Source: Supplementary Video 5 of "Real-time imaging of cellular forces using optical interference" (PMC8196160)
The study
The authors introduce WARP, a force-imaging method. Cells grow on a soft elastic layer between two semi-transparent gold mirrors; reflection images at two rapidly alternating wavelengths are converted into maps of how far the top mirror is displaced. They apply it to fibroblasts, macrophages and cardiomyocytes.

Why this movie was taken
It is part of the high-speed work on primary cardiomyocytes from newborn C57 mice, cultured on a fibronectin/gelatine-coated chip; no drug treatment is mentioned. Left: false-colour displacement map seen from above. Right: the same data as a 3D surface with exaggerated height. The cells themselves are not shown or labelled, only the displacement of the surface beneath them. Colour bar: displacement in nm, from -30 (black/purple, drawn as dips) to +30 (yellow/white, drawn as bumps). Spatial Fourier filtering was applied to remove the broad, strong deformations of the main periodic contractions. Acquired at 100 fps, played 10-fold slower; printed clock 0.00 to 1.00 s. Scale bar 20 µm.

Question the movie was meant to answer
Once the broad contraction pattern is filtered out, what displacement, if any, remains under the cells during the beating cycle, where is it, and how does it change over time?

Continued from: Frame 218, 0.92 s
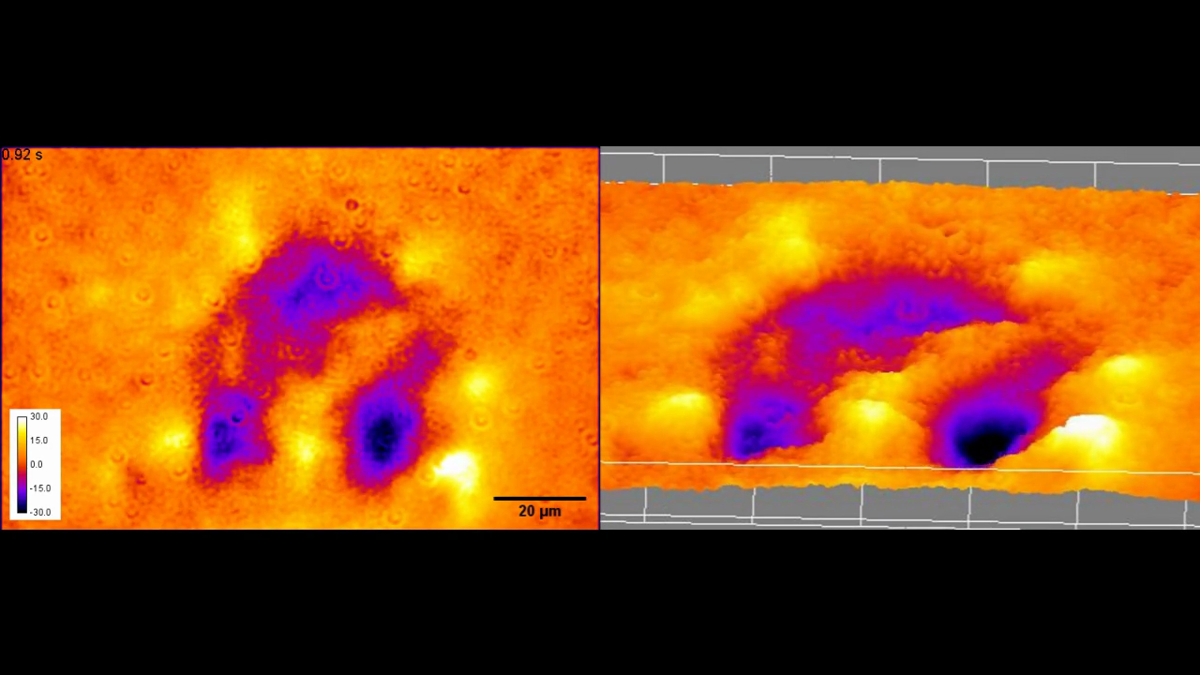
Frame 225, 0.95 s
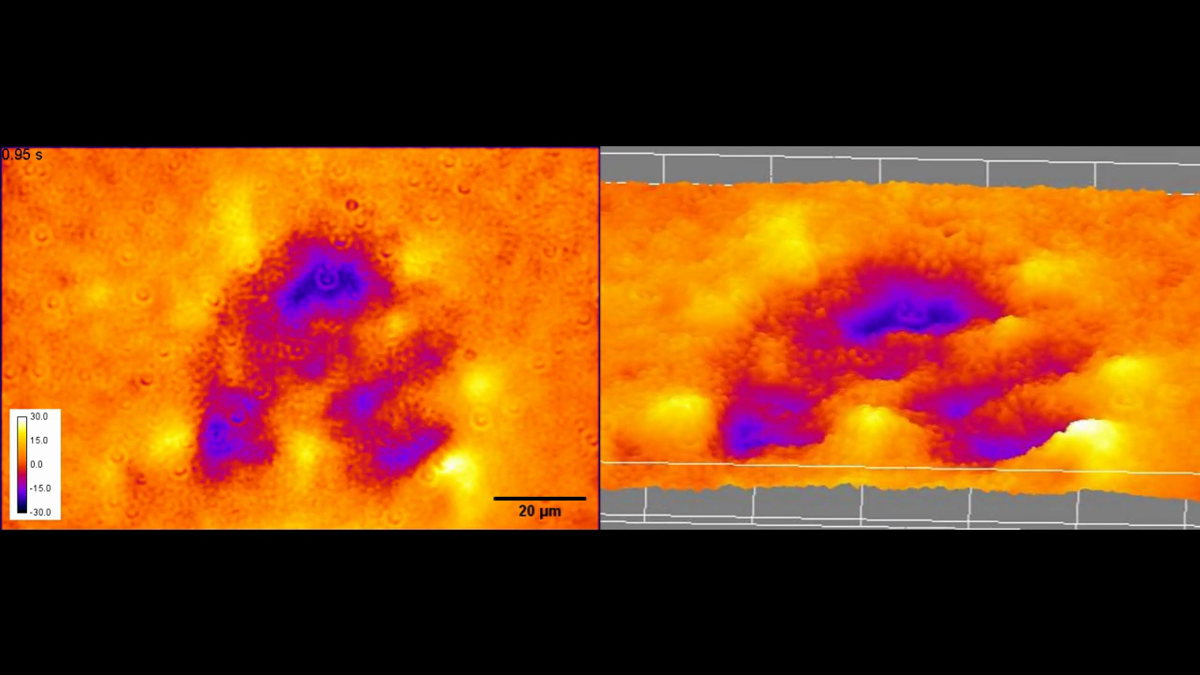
The cardiomyocytes release most of the shorter zone's push within 20-30 ms, leaving the deepest remaining push in the long zone between its inner end and the bend. By 0.94 s the shorter zone's rounded pit has become a diffuse, shallow depression, which then separates into two weak patches. The strong lift beside it falls over the same period, its half-way point coming only about 10 ms after that of the pit, so pull on the adhesions and push under the cell body are released nearly together. Cross-bridges in bundles there are probably detaching quickly after a late hold, as the unloading front reaches this last end of the zone.

The long zone's pit deepens from about -21 to -26 nm and becomes more compact, while the outer pit shallows slightly. One region gaining push as another loses it suggests that still-active bundles are taking up load, as SPOC or a tug-of-war between sarcomeres would produce, or the cell body could be settling back.

The ridge between the zones sinks into a patchy link, as it did around 0.69 s. Its return supports this as a late-relaxation feature, although a repeating filtered remnant of the main beat could also produce it.

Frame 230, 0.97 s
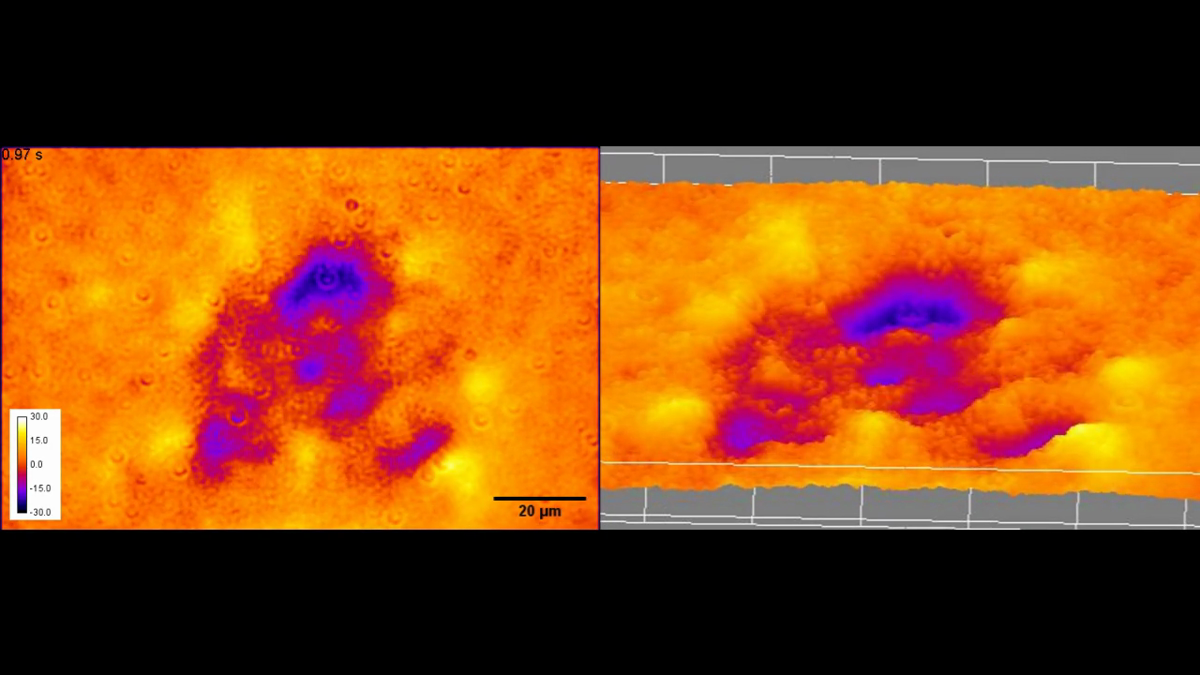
The cardiomyocytes move into late relaxation, losing load at the edges of the shorter zone while a central column of indentation links it to the long zone. The shorter zone's outer patch shrinks first, as its strong neighbouring lift begins to fall. By 0.97 s its other patch has lost the arm reaching outward, that lift has weakened further, and the ridge between the zones has flattened into the column. A small pit deepens in the hollow of the arc. The outer pit shallows slightly, but the long zone's main pit keeps its depth and narrows.

Cross-bridges are probably detaching in peripheral bundles, easing pull on their adhesions, while the cell body settles or later-relaxing bundles press centrally. A third appearance of the column strengthens it as a late-relaxation feature, now about 0.16 s after contraction onset rather than about 0.21 s, so relaxation timing varies. Connected indentation still does not prove one cell body, and a filtered remnant of the main beat could join the zones.

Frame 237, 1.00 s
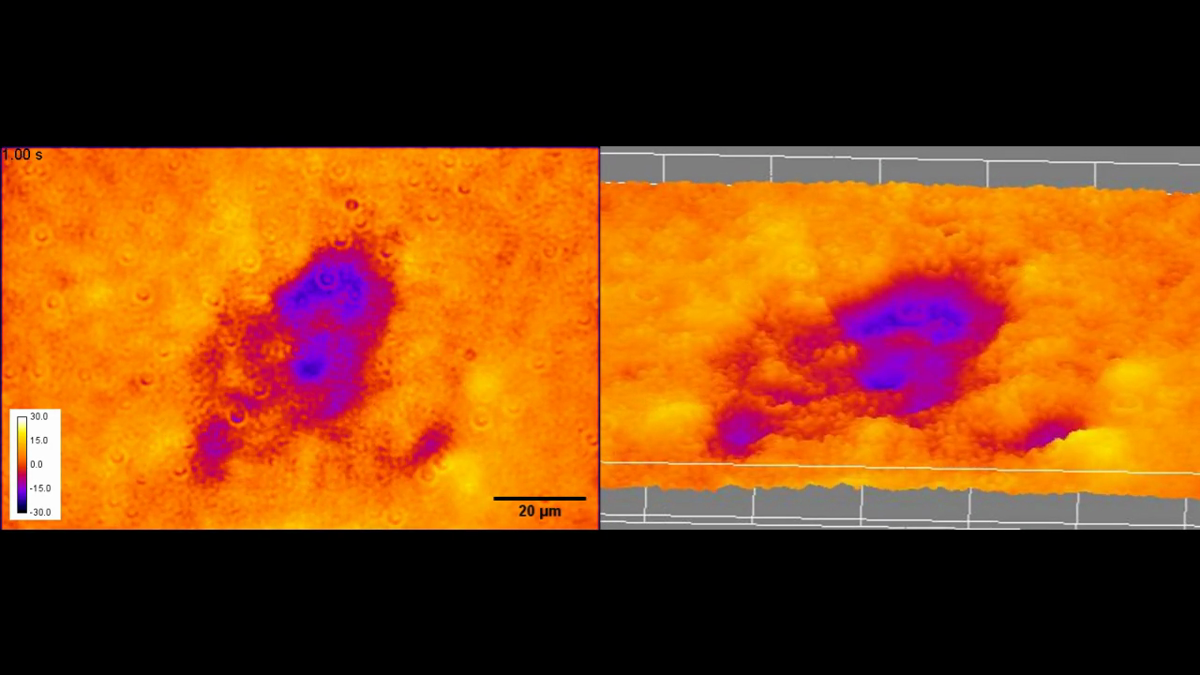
The cardiomyocytes end the movie still relaxing, as pull at the periphery falls and the remaining push gathers under the centre. The lifts around both zones flatten, the strongest one beside the shorter zone only partly, while that zone's outer patch and the long zone's outer pit shrink to weak remnants. Meanwhile the pit in the hollow of the arc deepens to about -20 nm, and the central column merges broadly with the long zone. The long zone's main pit, the last deep one, holds until about 0.99 s and then shallows.

Probably cross-bridges are detaching in the last tensioned bundles and the thick cell body is settling back, much as near 0.43 s; the deepening hollow pit, growing while every lift falls, could also be a small SPOC event. A merged depression favours one cell body or tightly coupled neighbours, but filtered remnants of the main beat could also join the zones.

No third steep onset appears, though at the 0.31 s spacing of the last two none would yet be due. Across the movie, two kinds of change recur: steep rises that involve all sites within 10-15 ms, and smaller, regional changes that move along the zones in between. The first look like triggered contraction and the second like SPOC waves, but neither calcium nor sarcomeres are imaged.

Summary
In cardiomyocytes, each action potential normally releases calcium, myosin shortens the myofibrils, and adhesions carry the tension to the surface. Moderately activated sarcomeres can also oscillate at steady calcium and pass the oscillation along the myofibril: spontaneous oscillatory contraction, or SPOC (PMC7532212). The study's caption attributes the residual in this movie to SPOC waves in the resting phase. Calcium, myofibrils and adhesions are not imaged.

The cells begin already loaded in a long curved zone and a shorter one, with pits (push, probably under the cell body) and lifts (pull, probably at adhesions). Unloading sweeps along the shorter zone between 0.13 and 0.22 s and the bend of the long zone empties by 0.20 s. A local reload along narrow lines follows, from about 0.22 to 0.30 s. By 0.43 s the remaining push has gathered centrally. Two steep loadings begin near 0.48 and 0.80 s. Each restores pits and lifts at familiar sites, with every site passing half of its rise within 10-15 ms, then unloads more slowly, region by region, with load handed along the zones. By 1.00 s most lifts have flattened and push is mostly central. The adhesions probably persist while the load on them varies.

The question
Displacement clearly remains after filtering: pits reach at least -30 nm in two zones tens of micrometres long, with lifts beside them and a ridge between. Unfiltered beats in the study's other recordings reach hundreds of nanometres. The residual has two parts. One rises almost everywhere together and falls over 0.2 s or more; a single spatial pattern of this kind carries about two-thirds of the variance. The other is smaller, out of phase between regions and moves along the cells, most clearly in the unloading of the shorter zone, the reload near 0.29 s and the drift of the inner pit at 0.71-0.77 s.

The moving part fits SPOC waves. The synchronous part is too fast across the field for such a slow wave; it fits beats that the spatial filter left behind, or many sarcomeres oscillating in phase. Without the unfiltered trace, I cannot settle which. Without cell outlines, I cannot place the sites under particular cells, and scale saturation hides some peaks.

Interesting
1. *Load travels along the cells.* In the shorter zone, unloading runs from the outer arm to the other end at about 0.2 mm/s in the first cycle and 0.25 mm/s in the last; the middle cycle is less orderly. I am fairly sure of the movement, less of its cause. Calcium waves run at 0.12-0.19 mm/s in damaged rat cardiomyocytes (PMC9842683), so speed alone cannot separate them from SPOC. Calcium imaging with labelled sarcomeres, and ryanodine-receptor block, would: SPOC should not need local calcium release.

2. *A weak reload appears between beats, at 0.22-0.30 s.* It comes about 0.2 s after the same sites were last loaded and lasts about 0.1 s, without raising most lifts. Fast sarcomere oscillations near 7 Hz occur on top of a slow calcium rhythm in warmed neonatal rat cardiomyocytes (PMC7687892), so SPOC is plausible; a local calcium release or elastic recoil is not excluded. Recording the unfiltered map and voltage together would show whether it falls in the resting phase.

3. *Loading is synchronous, unloading is not.* Rises differ by 10-15 ms between sites some 60 µm apart, while decays are spread over about 0.1 s and change order between cycles. The sharing also shifts modestly: the bend has about half the near-limit area of the shorter zone at 0.54 s and nearly as much at 0.84 s. A common trigger followed by independent relaxation would explain this. Many paced beats with simultaneous calcium imaging would test it.

